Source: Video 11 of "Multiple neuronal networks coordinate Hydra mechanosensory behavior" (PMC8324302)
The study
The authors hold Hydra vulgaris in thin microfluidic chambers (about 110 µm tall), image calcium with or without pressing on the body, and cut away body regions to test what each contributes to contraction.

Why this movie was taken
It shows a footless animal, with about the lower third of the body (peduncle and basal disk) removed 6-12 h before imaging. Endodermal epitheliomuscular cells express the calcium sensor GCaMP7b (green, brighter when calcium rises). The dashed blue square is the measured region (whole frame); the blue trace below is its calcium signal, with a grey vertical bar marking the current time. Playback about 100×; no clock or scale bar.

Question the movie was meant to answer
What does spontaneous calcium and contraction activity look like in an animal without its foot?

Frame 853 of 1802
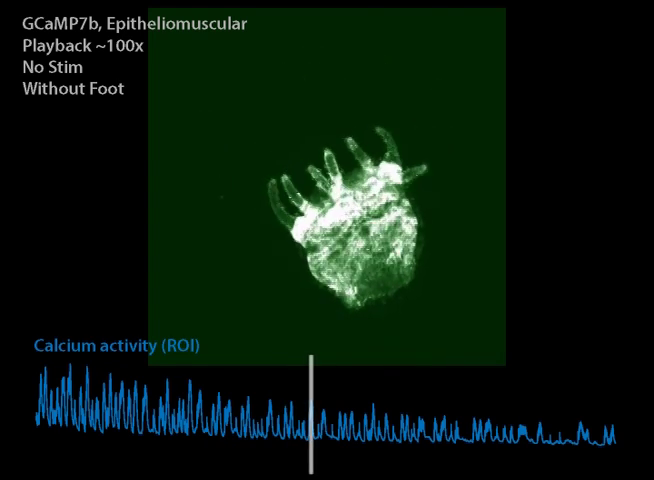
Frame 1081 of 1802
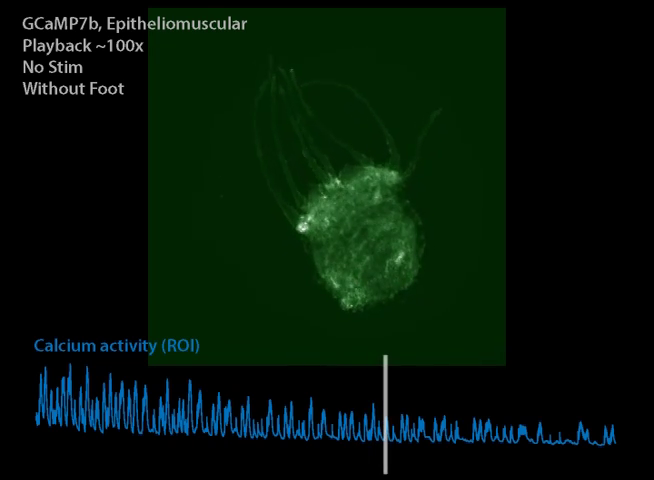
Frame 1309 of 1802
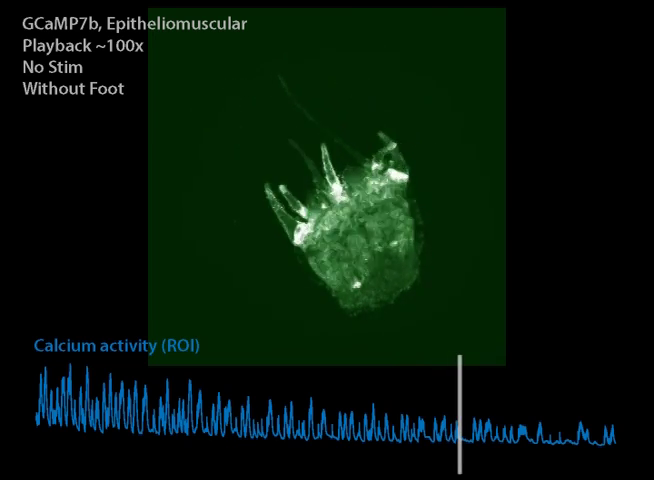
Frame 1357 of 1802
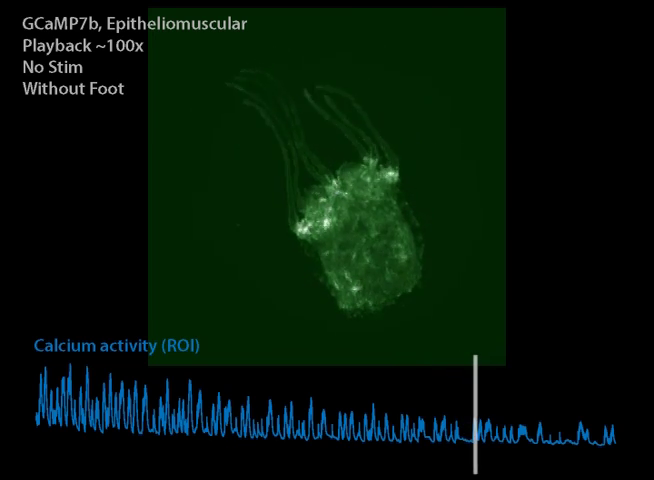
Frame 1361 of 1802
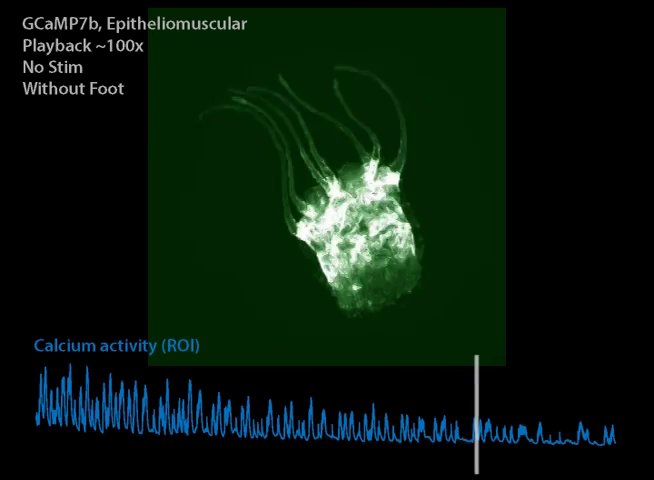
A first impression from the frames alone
Aboral endoderm progressively drops out of strong events behind a fairly sharp transverse border. Seen: at 161, 309 and 515 GCaMP7b lights the column down to the aboral end. At 853 part of the aboral flank lags. At 1361, 1573, 1689 and 1698 the tissue headward of a repeated border is near saturation while the aboral wedge stays near rest. Between events the two zones differ much less (1357, 1749), so low sensor expression alone does not explain it. Known: other work reports that excitation travels from head to foot in the body's motor circuit (PMC8144215), and the endodermal sheet is gap-junction coupled. Inference: conduction or excitability is lost over the recording near the wound. This would be an acquired functional block in an epithelium normally expected to act as one unit. Cause unknown: uncoupling, lost innervation, sick tissue or phototoxicity.

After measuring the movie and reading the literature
Tissue near the cut stops joining contractions
In two of two footless Hydra filmed, tissue next to the healed cut lit up less and less during body-wide calcium events while tissue further up kept firing, but the films cannot tell an electrical block from damage, sensor loss or folding.

First, what is missing: nothing in these films can separate a conduction block from damage, sensor loss or a folded wound. That needs a reference dye, a coupling test or direct stimulation of the quiet tissue. The available test, fractional calcium change, gave a mixed answer.

What is seen is a loss of signal beside the healed cut. In this footless animal, early calcium events reach close to the aboral end and late ones stop short. Events in which the aboral rise was under a tenth of the mid-body rise numbered 0 of 14 in the first 300 frames and 22 of 26 after frame 900. A fixed band that ignores movement of the tissue end shows the same: 1 of 14 to 22 of 26 on the left, 0 of 14 to 18 of 26 in the centre. The quiet cap is not clipped.

The first reader's account needs narrowing. Most headward retreat happens before frames 600-800, on the left and centre only; the right border hardly moves, and there is late rebound. Tissue on the border keeps firing.

Several measurements weaken a functional block. The cap starts 2.7 times brighter at rest than mid-body and ends at 0.6 times. Its fractional response was already only a fifth of mid-body's before frame 300, falling to 0.07. In three of six fixed bands the fractional ratio has no trend. Much of the raw loss therefore travels with loss of resting light, as injury, sensor loss or bleaching would give.

The second footless animal also loses aboral signal: fixed regions fall to about 5-14% of the oral rise, and the end-anchored measure goes from 1 of 8 weak events to 12 of 21, though its fractional trend is not significant. It also shows a straight, fold-like wedge. The whole animal gave 1 weak event in 64, the bisected animal 0 in 11. Two footless animals against two controls, without a sham cut, make a link with the cut suggestive only.

Damage is my leading account: the authors worried that immobilisation would exacerbate resection wounds, and cell death at Hydra cuts is established. Partial entry at frames 729 and 857 between near-failures keeps a living block possible.

The nearest paper is the source itself, which averages the whole frame; its Fig. 3 and supplements 1, 3, 4 and 5 do not plot activity along the body. I found no report elsewhere, in searches limited to titles and abstracts. What is left as new is modest: whole-frame amplitude in long footless recordings can hide a shrinking active area.

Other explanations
1. Functional block in living tissue (uncoupling, lost innervation, low excitability), about 0.18. For: partial entry at 729 and 857 between near-failures; Video 10's right lobe keeps 0.61-0.88 of oral resting brightness while events fail. Against: dF/F has no trend in 3 of 6 fixed bands here; in Video 10 the end-anchored dF/F trend is not significant (rho -0.23, p 0.11) and its median rebounds to 0.38 after 900. No coupling, voltage or stimulation data.

2. Geometry (folded or pinched sealed end, endoderm withdrawn or out of focus), about 0.23. For: straight-edged fold-like wedge in Video 10; tissue end creeps outward while the active edge does not. Against: texture remains visible at rest; the area lit early on.

3. Faster bleaching of a zone that starts bright, about 0.09 alone, likely a contributor. For: dF falls more than dF/F; authors attribute falling amplitude to bleaching; drawn trace baseline falls while displayed mid-body rest stays level, suggesting rescaling. Against: event-to-event variation; the end-anchored dF/F still falls. A fixed background could depress dF/F too.

4. Clipping, colour map or splice artefact, about 0.02. The dim cap is unclipped, and monotone scaling keeps spatial order.

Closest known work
Nearest opened: PMC8324302 (source, passages): same movies, whole-frame signal. New here: only the spatial loss of signal near the cut, in two animals.

PMC11452936 (opened, passages): synchronous neuron activity lost with the foot and restored over about 48 h. Same cut end; neurons and recovery, not endoderm and loss within a session.

PMC8144215 (opened, passages): head-to-foot spread in body neurons, detected under procaine; intact animals, no acquired block. It does not fix direction in endoderm; the source cites Szymanski and Yuste 2019 for foot-to-hypostome spread (not opened).

PMC8049744 (opened, passages): widespread apoptosis by 3 h at both cut types; supports a damaged margin.

PMC7452734 (opened, passages): whole-body muscle calcium in mounted, uncut animals.

PMC3882753 (abstract opening only): innexin-2 antibody reduces contractions; neuronal junctions.

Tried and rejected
Saturation as cause: rejected. Steady advance of the border over 853-1698: rejected. Sampling lag: allowing one sample either side leaves the 10% dF counts unchanged. Tissue-end movement as the whole cause: rejected, fixed bands also lose dF, though it adds to the cap width. Fixed regions in a check, meant for the wedge, lay on the border at px ~71-76; they show no dF/F loss and so bound the cap. In Video 4, fixed regions suggested a falling dF ratio (2.06 to 0.99); the end-anchored measurement shows no trend, so both are reported. Body-column movies unscorable. Only every fourth frame was available, so conduction direction within an event could not be tested. No sham-cut control exists.

